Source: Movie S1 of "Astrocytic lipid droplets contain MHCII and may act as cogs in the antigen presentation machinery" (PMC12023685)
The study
The authors examine lipid droplets, the organelles in which cells store neutral lipids, in astrocytes in the context of Alzheimer's disease and neuroinflammation. They use human brain tissue, cortical organoids and cultured astrocytes differentiated from human induced pluripotent stem cells.

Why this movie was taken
It follows lipid droplets in living cultured astrocytes over time, to complement images of fixed cells. The dye BODIPY 493/503 labels neutral lipids and is shown in red; the grey image shows the cells in transmitted light (it looks like phase contrast, but the paper does not say). Single panel. The methods give one image every 10 min at 37 °C for 48 h, with time points of interest exported at 4 frames per second; the file has 28 frames. No clock or scale bar is visible in the first and last frames. The paper does not say whether these cells received amyloid β. Authors' letters or an arrow may appear in some frames.

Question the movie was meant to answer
Where are the labelled lipid droplets in living astrocytes, and does their location change over time, within or between cells?

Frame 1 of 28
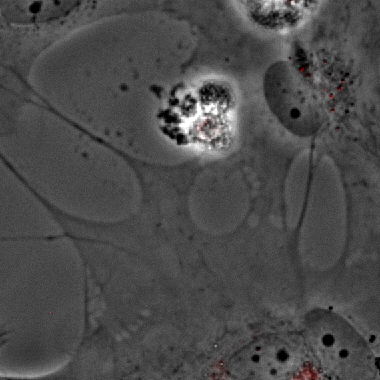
These astrocytes, derived from human stem cells, form a thin, spread network, with flat sheets and slender processes surrounding what look like cell-free gaps. Each cell can store surplus fatty acids as triglycerides and sterol esters in lipid droplets. Droplets form from the endoplasmic reticulum, move along microtubules in many cell types, and are consumed by lipolysis or lipophagy, which supplies fuel and limits the toxicity of free fatty acids. Astrocytes are also known to take up lipids from other cells. The experiment asks whether this store stays put, is redistributed within a cell, or passes to a neighbour.

At the start, the store is mostly perinuclear. One astrocyte holds discrete BODIPY-positive puncta in the granular cytoplasm along one side of its nucleus, while denser neutral-lipid clusters lie beside the nucleus of another cell, near an adjoining nucleus. The thin sheet between these cells is almost free of label, so droplets arriving there should be easy to spot. Many dark granules lack BODIPY and are probably other organelles, such as lysosomes, so dark contrast alone does not identify a droplet. Two rounded, highly refractile bodies, packed with granules and carrying weak BODIPY signal, are probably retracted or dying cells. A single frame cannot show movement or transfer.

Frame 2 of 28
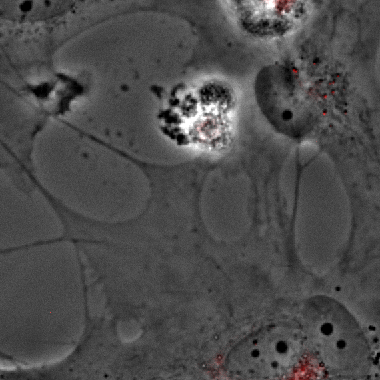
The astrocytes are remodelling their network while each keeps its neutral-lipid store beside its nucleus. In the cell with discrete puncta, nucleus and droplet field shift together by a fraction of a nuclear width, so most of the droplets' displacement is probably carriage with the cell body. Their spacing also changes slightly, which fits short local movements, but individual droplets cannot be matched securely. Below this nucleus, the thin strand now forks as membrane bridges the top of a gap, probably through actin-driven edge remodelling. The paired nuclei also shift with their dense BODIPY clusters, and the sheet between the cells remains almost free of label, so no transfer is visible.

The central rounded body is nearly unchanged, as expected of dead remains, whereas the upper one has moved and shows a stronger BODIPY patch. A dark, unlabelled body appears on a process, probably debris or a retracting fragment.

One correction: several puncta sit consistently just below dark granules, suggesting channel offset, so more of those granules may be droplets than I proposed.

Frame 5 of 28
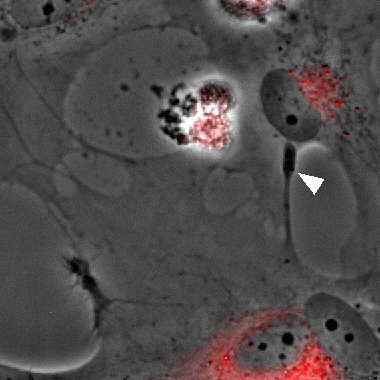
One astrocyte process now carries a compact swelling that contains a little neutral lipid. Its thin strand thickens just below the nucleus with a dark mass and small beads along it, then the mass becomes a short rod, set off from the nucleus, with BODIPY at its lower end (arrowhead). This is probably cargo packed into a narrow process, perhaps moving along microtubules. The strand's owner and what lies at its far end are unclear, so transfer is not shown, and the channel offset blurs the label's position within the rod.

BODIPY rises abruptly and together in both rounded bodies and several astrocytes, so staining or display probably changed, or time was skipped; it is weak evidence for new lipid storage. The haze still hugs the nuclei and spares them, consistent with dye in ER-rich membranes around brighter droplets.

Meanwhile, the sheet spreads over several small gaps, while the forked membrane bridge disappears, so that bridge was transient.

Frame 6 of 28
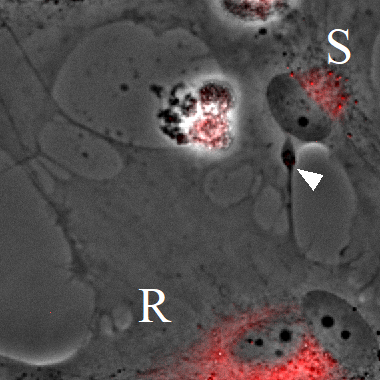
The neutral-lipid cargo stays in the strand while its swelling changes shape. The rod shortens into a spindle that tapers toward the nucleus of cell S, with BODIPY now spread through its dark core instead of sitting only at the lower end. Its centre barely moves although the nucleus and perinuclear droplets of S shift away, so it is not simply being carried with that cell body. Compaction of cargo, or membrane tension in a narrow process, could round it up this way. The strand runs down to the sheet marked R. The letters probably mean sender and recipient, which is the authors' interpretation; cytoplasmic continuity with S and entry into R are still unseen.

At the margin of the large gap, a dark, unlabelled mass with a side thread disappears, leaving a faint thickening and two small openings nearby. It probably flattened into the sheet, as contracted membrane would, although detachment is possible.

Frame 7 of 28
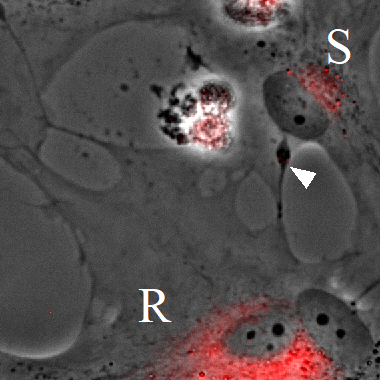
The lipid-bearing strand is now being pulled sideways, and a second cargo cluster has gathered further along it toward R. The astrocyte sheet reshapes the gaps on both sides: the gap beside the arrowhead widens, the smaller one opposite shifts and rounds, and its neighbour shrinks. The spindle keeps its BODIPY signal and moves about as far as the nucleus of S, in the same direction, so most of its displacement is probably passive. This weakens my earlier argument that it is independent of that cell body.

Lower down, a faint bead becomes two dark, closely spaced beads without clear BODIPY. Organelles may be bunching there or cargo advancing from the spindle, but no intermediate step is visible and the spindle has not obviously shrunk.

R's perinuclear BODIPY haze strengthens slightly with no labelled path from the strand, so it does not show transfer. Beside the central rounded body, a dark, unlabelled tapered process appears as a lobe of the large gap closes, consistent with local edge remodelling.

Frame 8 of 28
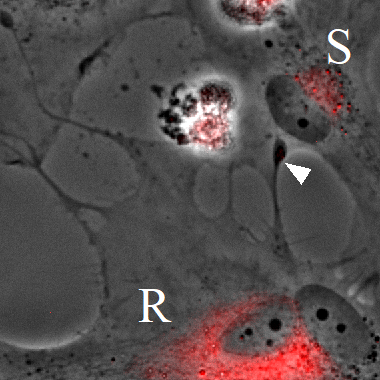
The lipid-bearing swelling now looks less attached to S and more continuous with the process running toward R. It changes from a spindle tapered at both ends to a teardrop, blunt below the nucleus of S and drawn into a tail on the R side, with weak BODIPY still in its core. It shifts slightly away as the nucleus moves the opposite way, so my idea of passive carriage with S no longer fits. Loss of tension on the S side, or thinning or release of that attachment, could explain both changes, but a connection too thin to see may remain.

Farther down, the paired beads are gone, and the strand ends in a broader, granular foot in the sheet above R. The beads may have moved into it or dispersed. The foot has no clear BODIPY, so lipid delivery is still unproven.

Elsewhere, the sheet thins into new openings beside the strand and covers part of the large upper gap. The dark process there disappears as another body appears at the far margin; they cannot be securely matched.

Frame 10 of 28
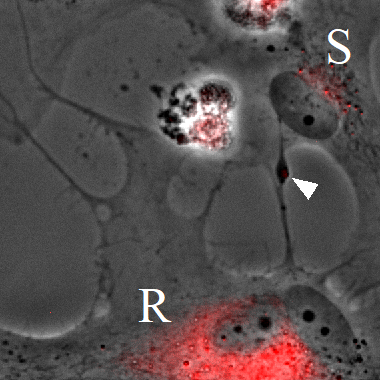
The lipid-bearing cargo now advances along the strand toward R. Its swelling barely moves at first, then shifts by roughly a fifth of a nuclear length while S's nucleus drifts slightly the other way and the strand's foot near R stays almost in place, so carriage with S cannot explain it. A thread now visibly joins the swelling to the edge of S, correcting my suggestion that this attachment was being lost.

A small dark bead ahead of the swelling, without clear BODIPY, advances almost in step. This could be motor-driven transport or the strand's contents sliding toward R. If frames are 10 min apart, net progress is far slower than typical motor runs, perhaps because bulky cargo stalls in a narrow process.

The sheet withdraws on both sides, leaving the strand as a bridge between enlarged gaps. S's perinuclear BODIPY haze thins, but far too broadly to be explained by this small cargo; focus or dispersal is likelier. Entry into R remains unseen.

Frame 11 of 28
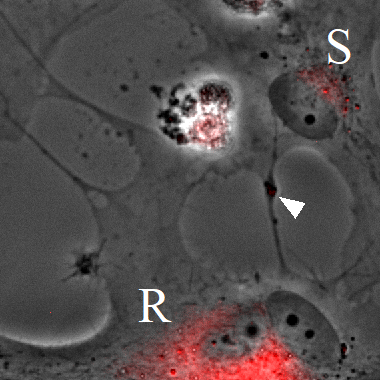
The lipid-bearing cargo keeps advancing toward R, by roughly a fifth of a nuclear length away from S, whose nucleus barely moves. The whole strand also swings sideways in the same direction as R's paired nuclei, so that sideways motion is probably passive. Yet the swelling gets closer to the strand's foot, which indicates real progress along it. It now looks two-lobed, with weak BODIPY mainly in the lobe facing R, suggesting several organelles packed together rather than one large droplet. The unlabelled bead ahead also advances, but slightly less, so the two are not rigidly linked. Motor-driven transport and sliding of the strand's contents both remain possible. The thread back to S lengthens without visibly breaking, and no label has reached the foot.

The band beside the left-hand gap disappears as that gap broadens. Along the large gap, the sheet covers small openings while a spiky, unlabelled body appears at its edge, probably a locally contracted process held by thin retraction fibres.

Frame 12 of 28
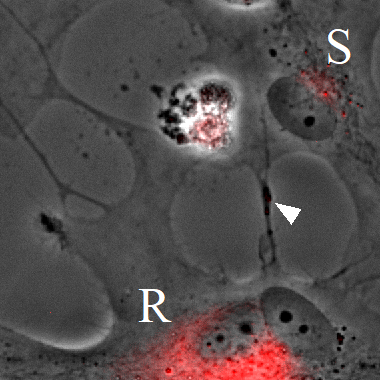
The lipid-bearing cargo in the strand is coming apart into separate packets, and the leading one is now closer to R. The two-lobed swelling stretches along the strand, and a smaller body with its own faint BODIPY signal lies just ahead of it, separated by a short gap. This supports several organelles packed together over one large droplet. The main swelling advances only slightly, the unlabelled bead advances further, and the nucleus of S hardly moves. Such unequal steps fit cargoes moving partly independently, perhaps on microtubule motors, although stretching of the strand could also spread them out.

The strand's end is remodelling too: near R it splits into two thin limbs around a small opening, probably because the sheet there thinned and withdrew. No labelled cargo has passed this fork, so entry into R is still unseen.

At the large gap, the sheet edge advances and the spiky body, if it is the same one, moves with it and becomes compact, as expected of a contracting process.

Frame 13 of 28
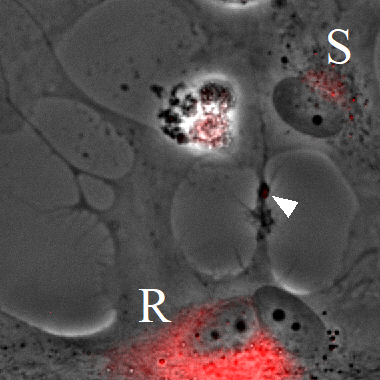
The sheet on R's side has extended up the strand toward the lipid cargo, so the gap between them shrinks mainly because the membrane comes to the cargo. Where the strand had split into two limbs, a broad column of cytoplasm now rises from beside R's nuclei, topped by a dark, spiky mass without clear BODIPY. This mass is probably an actin-rich ruffle or contracted limb membrane, perhaps including the earlier bead. Fusion of the limbs could also build the column, and its owner is not certain.

The labelled cargo rounds up and slips slightly back toward S, and the packet ahead of it is no longer distinct. It probably rejoined the cargo or was hidden by the mass. My picture of packets steadily separating and advancing therefore needs correcting: the cargo can regroup and reverse. Its BODIPY is still outside the column, so no uptake is shown.

At the large gap, the similar spiky body has gone, leaving a three-way thread junction and fine lines along the margin, so such masses are short-lived.

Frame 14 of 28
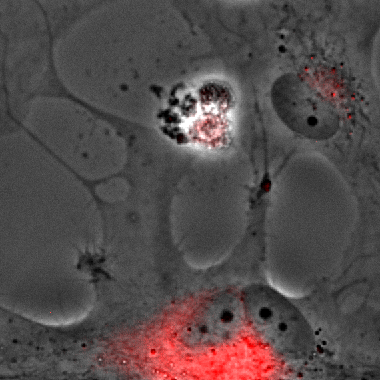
The sheet on R's side now reaches the lipid cargo. The cytoplasmic column between the two gaps broadens, and the dark, spiky mass at its top shrinks to a short granular remnant just below the cargo. This fits folded, actin-rich membrane unfolding as the sheet spreads, and makes a large organelle cluster less likely. The small unlabelled bead now in the column may have been released from the mass.

The BODIPY-positive cargo stays compact and slips slightly back toward S again, while R's nuclei shift sideways. It sits where several fine threads converge, at least one running toward S's side, so it may be held there by tension or engulfed at the junction. Contact is not uptake: no label enters the column, and no boundary between the cells is visible.

At the large gap, the sheet edge advances, the three-way thread junction is lost, and another spiky, unlabelled mass appears on the margin. Similar masses thus recur at remodelling edges without detectable neutral lipid.

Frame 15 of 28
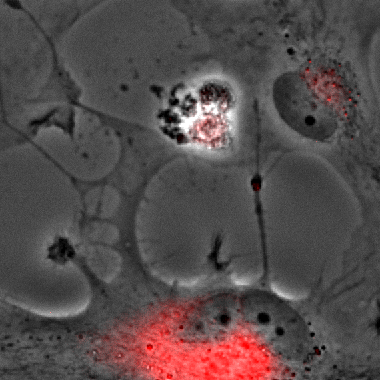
The astrocyte sheet has pulled back from the lipid cargo, undoing the contact on R's side. The broad column is gone, its neighbouring gap has widened, and a straight, narrow strand now runs past the cargo to the membrane beside R's nuclei. The strand probably persisted within or beneath the column and was tightened as the sheet withdrew, although a retracting column could also leave such a thread.

The BODIPY-positive cargo moves sideways with the strand but makes no clear progress toward R, and a small swelling without clear label lies below it. The strand now visibly continues past the nucleus of S, so a junction at S's edge is less certain than I suggested. Brief contact with the column produced no visible delivery.

Retraction is widespread: the sheet beside the large gap breaks into small openings crossed by threads, and its spiky mass compacts on a stalk. Dark, forked masses also appear in two other gaps without detectable BODIPY, probably collapsed membrane, which supports contraction over lipid accumulation.

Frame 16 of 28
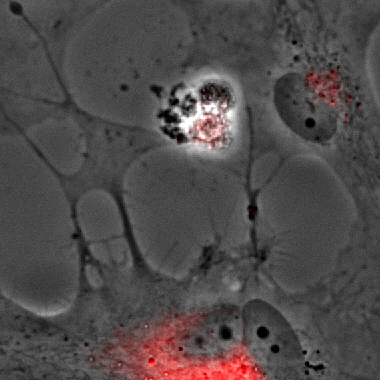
The lipid cargo resumes its advance toward R, and the sheet on R's side spreads back up to meet it. The BODIPY-positive swelling moves by nearly a third of a nuclear length while the nucleus of S hardly shifts, its largest step so far. The side thread joining the strand from S's sheet slides the same way, though less, so part of this movement is probably the strand and its web being pulled along. The remainder could be motor-driven transport or flow within the process. The cargo becomes blockier with a tapered leading end. Its BODIPY falls by nearly half while S and the central rounded body hold theirs, so the dye in it, or its height relative to focus, probably changed; the shape change could come with a shift in height.

R's nuclei and haze move away, so the sheet's return is local edge spreading. It ends in a dark, unlabelled mass with fine radiating fibres beside the strand, probably actin-rich membrane. Last frame's retraction was therefore temporary here, and the cargo remains short of the sheet.

The spiky mass beside the large gap disappears, while several small openings next to it merge, presumably as the membrane bridges between them gave way.

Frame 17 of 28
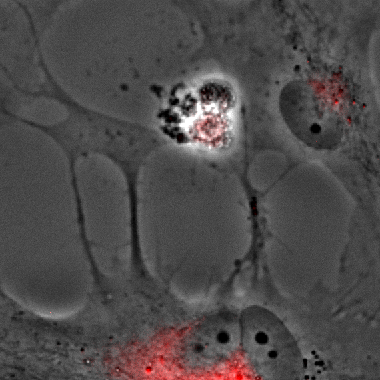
The lipid cargo slips back toward S and lengthens along the strand, its rear edge withdrawing further than its front, so the last advance has partly reversed. The blocky swelling becomes a narrow row of small dark units with weaker BODIPY along it, again favouring several organelles over one large droplet. S's nucleus moves slightly toward R while the cargo slips the other way, so S is not carrying it. Opposing motors or stretching of the narrow process could both spread it out.

R's side contacts the cargo again: a thin, ruffled column of cytoplasm, with small unlabelled swellings, now reaches up the strand where the fibre-rich mass stood. That mass probably unfolded into the column. No BODIPY appears within it, so contact still shows no transfer.

The sheet beside the column withdraws and the central gap rounds out. Its dark mass gives way to a small unlabelled bead on a thin process, probably contracted membrane. One side of this edge spreads while the other retracts.

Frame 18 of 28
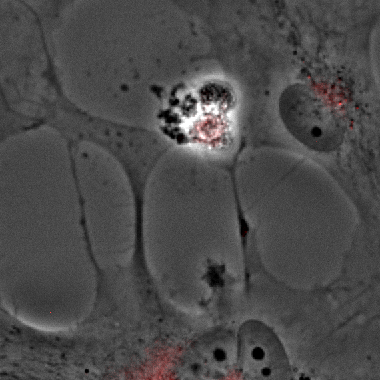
The lipid cargo advances toward R again as the strand loses its side tether to S's sheet. That thread no longer divides the gaps beneath S, which merge, and the strand swings straight toward the central gap, as expected if the thread had been pulling it sideways; in endothelial cells, membrane nanotubes under tension straighten in the same way when an anchor detaches [PMC4476149]. The BODIPY-positive row of units draws together into a compact spindle and moves by about a third of a nuclear length, while the nucleus of S barely shifts. R's nuclei move away in nearly the same direction, so the cargo closes little distance on them; tether release and pulling of the strand could explain much of the step, with motor transport adding to it.

The ruffled column has withdrawn, leaving a thin sheet along the strand and a small dark swelling without clear label. Beside it, a star-shaped, unlabelled mass stands on the retreating edge, probably collapsed column membrane. Contact was again brief. R's visible BODIPY haze shrinks, partly because the cell moves out of view and partly because BODIPY also dims in S and the stationary rounded body, so it says nothing about transfer.

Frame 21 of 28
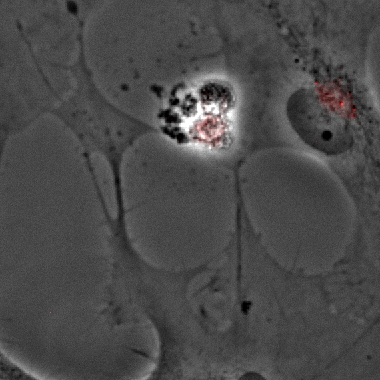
The lipid cargo has passed into the area covered by the sheet on R's side, the strongest evidence yet for movement toward R. It travels nearly one nuclear length while the nucleus of S barely shifts. Most of this comes in a first fast step, as R's nuclei withdraw by nearly the same distance, so R was probably pulling the strand. The cargo then keeps advancing more slowly while the remaining visible nucleus hardly moves, so pulling by R's cell body no longer suffices, and transport or flow along the strand probably contributes.

During the fast step, a ruffled, probably actin-rich edge sweeps up past the cargo, then smooths into sheet. The compact cargo keeps weak BODIPY and a bright halo for two frames inside this area; only afterwards does it become irregular, sit slightly off the strand's line and lose both. S and the central rounded body do not dim in that last step, so fading across the field cannot explain the loss. Flattening, release from the strand or uptake could, as could a change of height that put already dim lipid out of focus, and the cargo could lie above or below R's membrane. Delivery is therefore plausible, not proven.

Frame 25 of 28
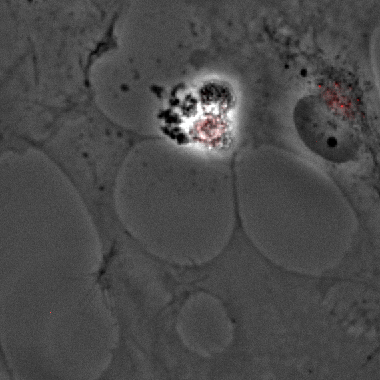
The dark cargo keeps travelling in R's direction until it leaves the field, so its fate stays open. In one step it moves about half a nuclear length further while the nucleus of S barely shifts, and R's last visible nucleus leaves the field in the same direction. The next step is about as long and takes it to the field's edge, where only the tip of what is probably the same body still shows before it too is gone. Pulling by R or its sheet, transport, or both could explain this. The cargo stays compact during the first step, which weakens flattening as the reason its BODIPY vanished. With no label on it and R out of view, neither delivery nor breakdown can be shown.

The strand's lower part merges into the spreading sheet, leaving a short bridge between two gaps. Beneath it, a wrinkled opening rounds and widens, probably as edge tension smooths its rim. The slit gap to one side closes, and dark, unlabelled masses come and go along remodelling edges.

S keeps its neutral lipid beside the nucleus. The haze weakens while discrete puncta persist, and the stationary rounded body dims too, so fading, focus or dye redistribution is likelier than loss to R.

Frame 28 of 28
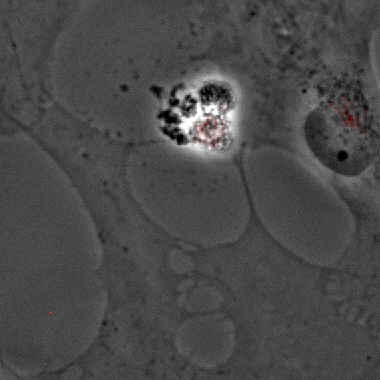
Astrocyte S keeps its neutral lipid beside its nucleus to the end. Nucleus and BODIPY-positive puncta drift together by about a fifth of a nuclear length, and one punctum stays at the same nuclear shoulder, so the store is mostly carried with the cell body. In one frame the label leaves S and the rounded body and lies over a cell-free gap and bare sheet, as the same pattern turned through half a circle, then returns; this is a channel mismatch, not lipid movement.

The sheet keeps remodelling. The upper gap widens as its dark, unlabelled mass disappears. The round lower opening turns ragged beneath a ladder of slits, and a chain of small openings then remains above it, so its smooth rim was temporary. The sheet probably thinned between actin-rich ribs that partly resealed.

The strand tilts but carries no visible lipid. The movie therefore shows a stable perinuclear store and one labelled cargo moving toward R, whose uptake remains unproven.

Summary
These astrocytes keep most of their neutral lipid beside the nucleus, within a thin sheet that constantly opens, closes and reshapes cell-free gaps. Times assume 10 min between frames; exported time points may omit intervals, so they are minimum values. In cell S, the BODIPY-positive puncta travel mostly with the nucleus from start to finish (0–270 min). A dark mass appears against S's nucleus at frame 4 (30 min), and by frame 5 (40 min) a small labelled cargo occupies a narrow strand between S and R. It changes between spindle, packets and a row of units, and advances, stalls and reverses. R-side sheet reaches it around 120–130 min, withdraws, and contacts it again at 160 min. The strand loses a side tether at 170 min. By 180 min the cargo lies in the area covered by R-side sheet, still labelled; its label is no longer detectable at 200 min. The dark body travels on and reaches the edge of the field by about 220 min. Motor transport may contribute, but strand tension and sheet movement explain part of its travel.

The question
The movie answers this partly. Labelled lipid lies mainly beside the nuclei of S and R, in rounded, probably dying bodies, and in one cargo within a thin strand. The perinuclear store of S shifts mainly with its nucleus (frames 1, 7, 13, 17 and 28), and its label fades about as much as that of the stationary rounded body from frame 5 on, so no loss of lipid from S is shown. The cargo does change location, moving from near S toward R (frames 5–22; compare 7, 13 and 17). Transfer between cells is plausible but unproven: the cargo's origin inside S was not seen, cell boundaries are not resolved, and its BODIPY disappears only after two labelled frames in the R-side area (19 and 20). R's nuclei have left view by frame 22. In other work, human astrocytes passed α-synuclein aggregates along thin protrusions [PMC5719970] and endothelial nanotubes carried lipid droplets both ways [PMC4476149], so such a route is possible.

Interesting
First, the cargo divides, regroups and reverses, suggesting several organelles rather than one large droplet (fairly confident). Motors may compete with strand tension or flow. Faster imaging of PLIN2, LAMP1 and tubulin, with nocodazole or laser cutting of tethers, could separate these.

Second, cargo label falls from frame 16 and disappears between frames 20 and 21 while a dark body persists and S and the rounded body hold their signal. This could reflect uptake followed by lipid breakdown, dye loss or a focus change (low confidence in any). Confocal stacks with differently labelled S and R membranes would test uptake; inhibiting ATGL or lysosomal lipase would test breakdown.

Third, R has a far broader perinuclear BODIPY haze than S. Measured beside its nuclei, this haze brightens about twofold between frames 5 and 15 while S and the rounded body fade, then dims. The cargo is still outside R then, so it is not the source; dye uptake, focus, cell thickness or new lipid are possible (confident of the difference, unsure of its cause). R's two adjoining nuclei move together, so it may be one binucleate cell or two attached cells. Membrane and ER labels, PLIN2 staining and lipidomics of sorted cells could distinguish these.

